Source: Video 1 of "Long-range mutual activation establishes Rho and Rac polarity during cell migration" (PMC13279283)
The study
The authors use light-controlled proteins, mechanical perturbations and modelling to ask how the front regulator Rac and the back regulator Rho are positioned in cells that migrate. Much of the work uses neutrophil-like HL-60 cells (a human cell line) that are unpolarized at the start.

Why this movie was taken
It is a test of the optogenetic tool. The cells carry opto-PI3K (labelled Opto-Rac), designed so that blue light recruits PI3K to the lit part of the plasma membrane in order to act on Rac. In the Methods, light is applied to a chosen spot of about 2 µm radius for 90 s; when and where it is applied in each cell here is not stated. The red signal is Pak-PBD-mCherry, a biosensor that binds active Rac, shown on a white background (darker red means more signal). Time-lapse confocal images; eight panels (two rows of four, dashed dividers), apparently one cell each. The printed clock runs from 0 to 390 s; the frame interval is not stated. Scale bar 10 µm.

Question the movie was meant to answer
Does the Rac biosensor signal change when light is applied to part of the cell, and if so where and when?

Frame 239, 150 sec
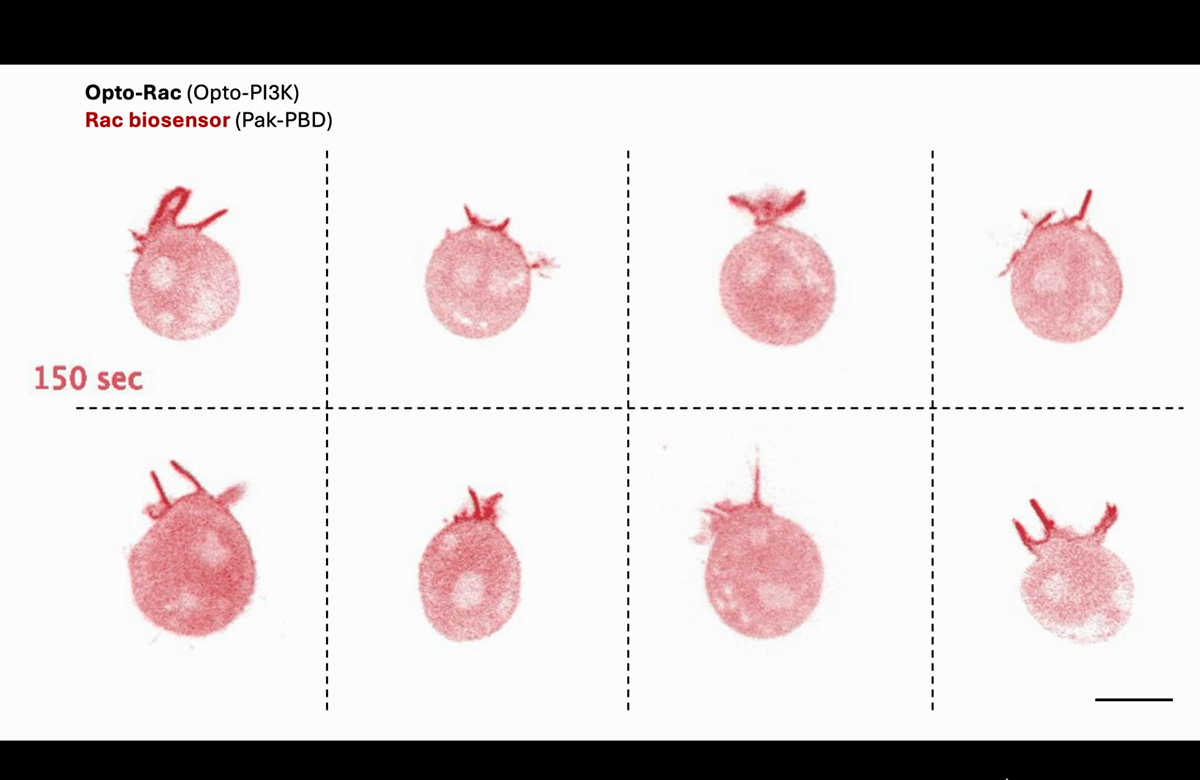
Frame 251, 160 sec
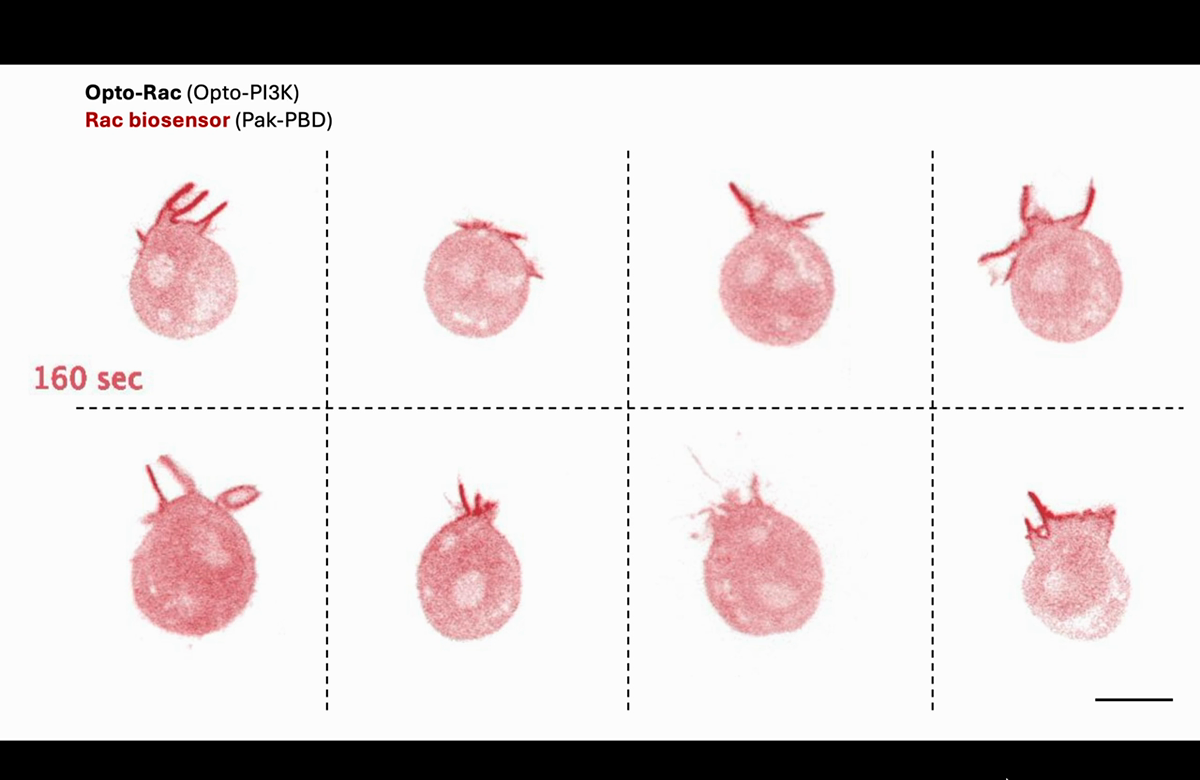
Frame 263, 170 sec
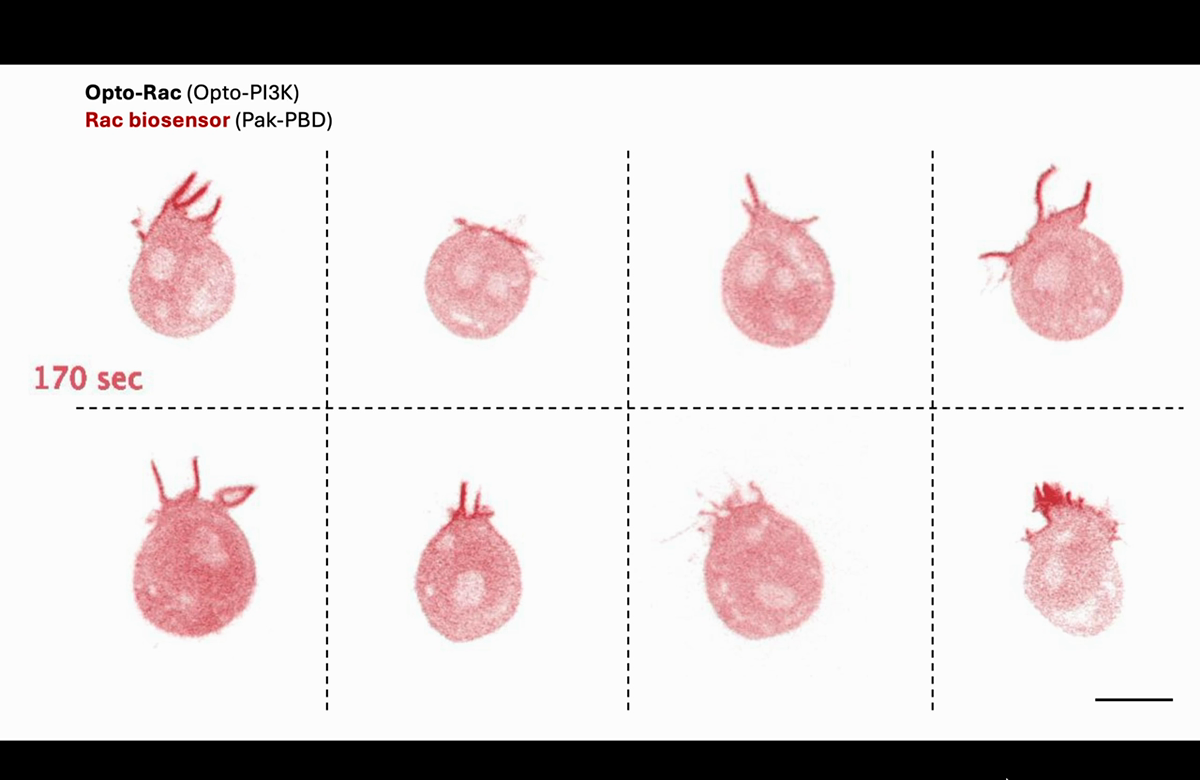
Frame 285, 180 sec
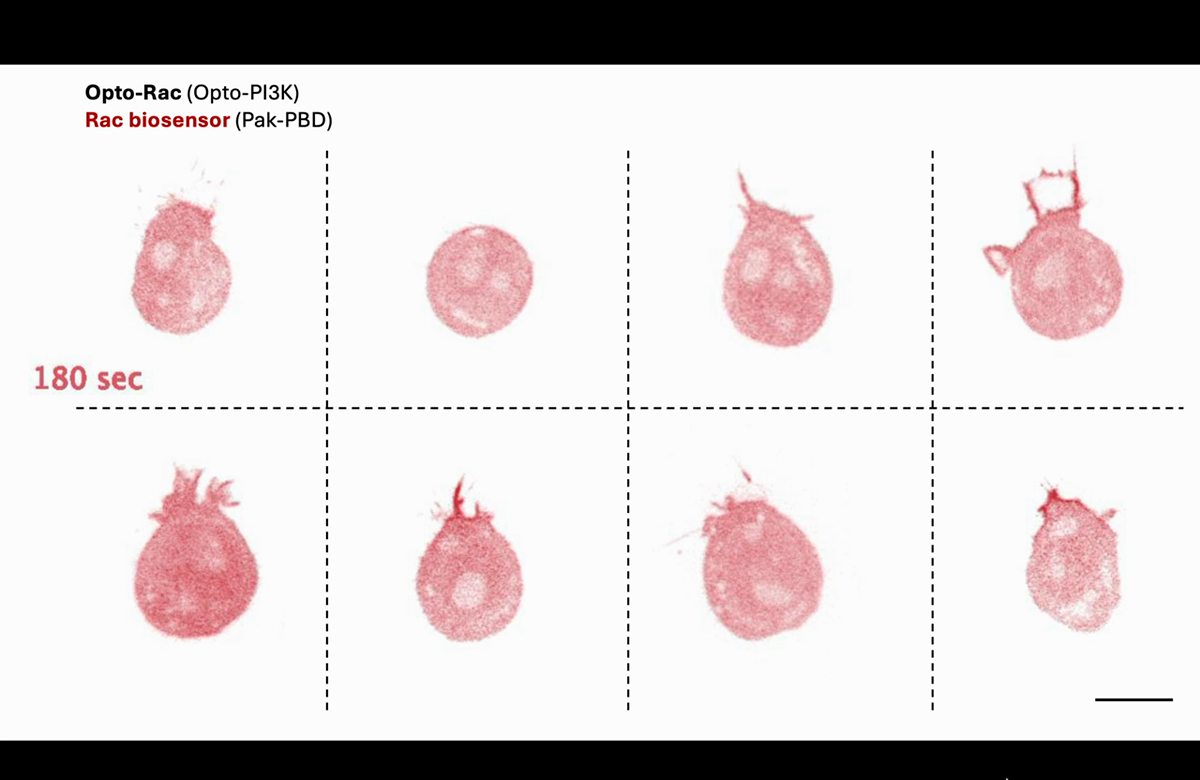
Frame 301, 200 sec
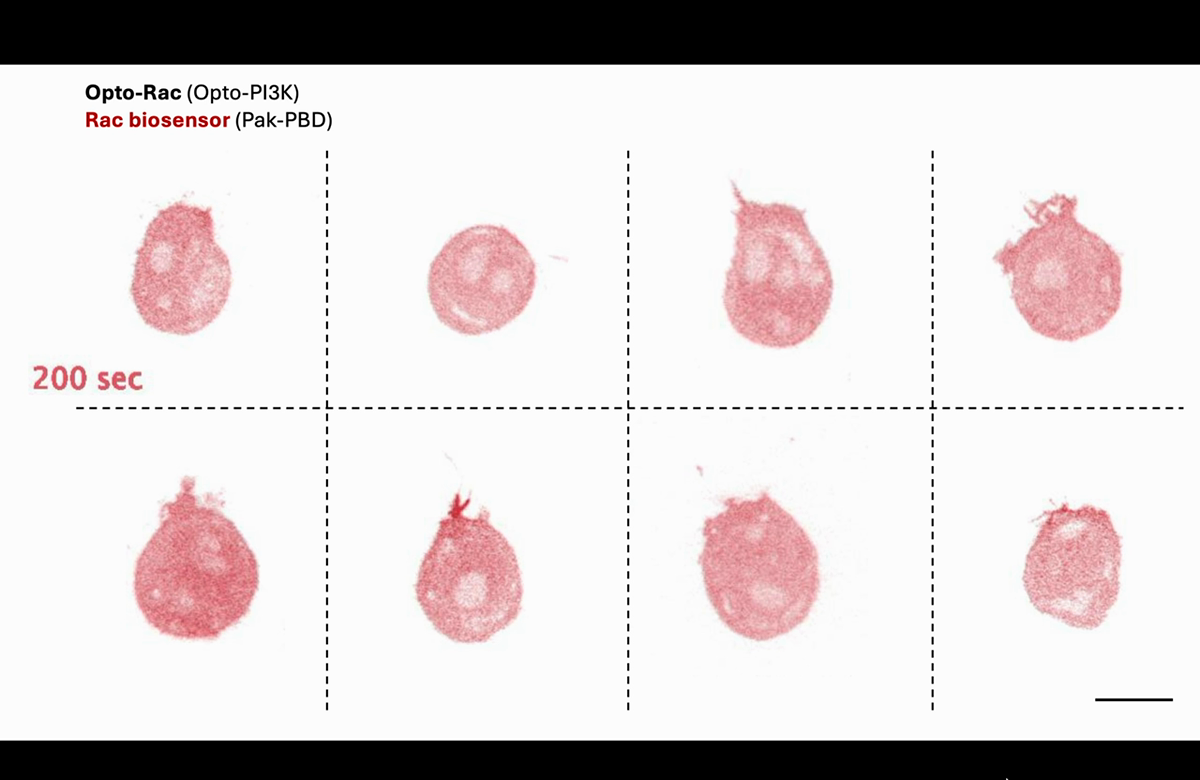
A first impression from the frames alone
Onset is scattered but shut-off is nearly synchronous, about 50 s after light-off. Frames: clear responses start anywhere from 50-70 s to 120-130 s. Yet dense Pak-PBD protrusions that still look strong at 170 s pale or vanish in several cells by 180-190 s: the first top-row arms become wisps, the second top-row band disappears, and the lower-left rods become broad pale folds. Late starters do not stay on correspondingly longer. If each burst had its own fixed lifetime, shut-off should be as scattered as onset. Inference: a shared countdown from light-off (tool release plus PIP3 falling below a threshold) ends the response steeply, while local excitability sets the start. If the panels are separate recordings, a common focus shift cannot explain it. The second lower cell keeps a dense tuft to about 210 s, so synchrony is not complete.

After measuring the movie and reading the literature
Rac signal fades after light-off, not in step
In all eight cells of one movie the Rac-rich protrusions fade within about 25 to 70 seconds after the blue light ends (by one measure), but the fading times vary about as much as the starting times, so the claimed near-synchronous shut-off is not shown.

The tests that would settle the cause, namely different light durations, a PIP3 sensor and 3D imaging, cannot be run on these files. No other opened movie pairs this tool with this sensor. Claims below concern eight cells in one movie.

The reader saw scattered starts but a near-synchronous stop about 50 s after light-off. The fading itself is real: top cells 1, 2 and 4 lose dense arms or bands between 170 and 190-200 s, and the lower-left rods turn pale. By a smoothed protrusion measure, all eight fade 26-68 s after the light mark goes. One measure disagrees: dark area puts the lower-left cell's half-offset at 116 s, before light-off.

Synchrony is not shown. Across twelve measure and threshold choices, onset SD was 22-29 s and offset SD 16-30 s, with p 0.38-0.92. Lower cell 3 loses its dark signal by 150 s; lower cell 2 keeps it at 200 s. Eight cells would reveal a threefold narrower offset about 77% of the time but a twofold one only 37%, so a modest narrowing remains possible.

The onset is partly scattered too, though less than the protrusions suggest. Relative to the side of the cell, the lit edge rises by 70-80 s in six of eight cells; top cells 1 and 3 rise only at 130 and 150 s. This narrows my first claim of seven of eight, since the side edge also rose at 70 s. Cytosol away from the light dims at 54-72 s in all eight, but bleaching may contribute; Video 6, the attempted control, dims from before its light. Some first arms look detached from the body, so growth outside the plane may delay their appearance; this is inference.

Offset did not track onset (slopes -0.29 to 0.44), where a fixed burst lifetime would give about one (0.37-1.62 in simulation). Several bootstrap intervals still include one. Gating by light-off is favoured; a PIP3 threshold is untested.

The paper already plots the average: Fig. 1d peaks near 170 s then declines, the kymographs agree, and with CK666 the signal falls soon after light-off. Fig. 3c shows the Rho sensor despite its legend. The supplement calls neutrophil-like polarization transient. Outside the source, PMC10553818 reports reversible PIP3 polarization and PMC12874148 notes loss of polarity when the stimulus ends. What remains new is per-cell spread in eight cells, which does not support the headline. I judge this an ordinary light-off decay with overstated synchrony.

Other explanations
(1) Tight shared countdown with a steep PIP3 threshold (the reader): for, mean offset 33-60 s after light-off, a 170-200 s fade in several cells, offset SD numerically smaller in most measures (16-21 s against 22-28 s for area-based ones); against, p 0.38-0.92, cells ending by 150 s or after 200 s, no PIP3 channel. About 15%. (2) Fixed burst lifetime: predicts slope near 1 (simulated 0.37-1.62); observed -0.29 to 0.44, duration SD 22-38 s; disfavoured, not excluded. About 10%. (3) Focus shift or editing jump common to all panels: panels update separately and fade at different steps. About 5%. Compatible and untested: local Rac inhibition shortening early responses (PMC10553818).

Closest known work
Nearest: the source paper PMC13279283 (opened): same tool, cells and sensor; mean decay after light-off plotted. What is left is only the per-cell spread in 8 cells. PMC10553818 (opened, two long passages): opto-PI3K HL-60 with PIP3 and Rac sensors; reversible PIP3 polarization, adaptive Rac, 90 s recovery half-time in latrunculin; no shut-off synchrony in passages read. PMC12874148 (opened, keyword passages): says cells lose polarity when the stimulus is turned off. PMC3737352 (opened, keyword passages): a different PI3K photoswitch, sensor recruitment half-time 25.5 s. PMC2518103, PMC4029798: abstracts only.

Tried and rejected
My own first claim, that onset is nearly simultaneous in 7 of 8 cells, was narrowed: the side edge also rose at 70 s, and front/side leaves 6 of 8. In top cell 1 and the last lower cell the early front rise fell back to about baseline at 110-120 s or 120-130 s before the large arms. The two-frame 1.06 rule also fires late at the back in 6 of 8 cells and at the side in 8 of 8, so it is a loose rule. Cytosol half-recovery is noisy; top cell 2 does not recover. Video 6 is not a clean bleaching control. Video 2 protrusion area is faint and partly disturbed by the drawn circle. Overlay artefact tested: no front rise on the first two images with the circle.

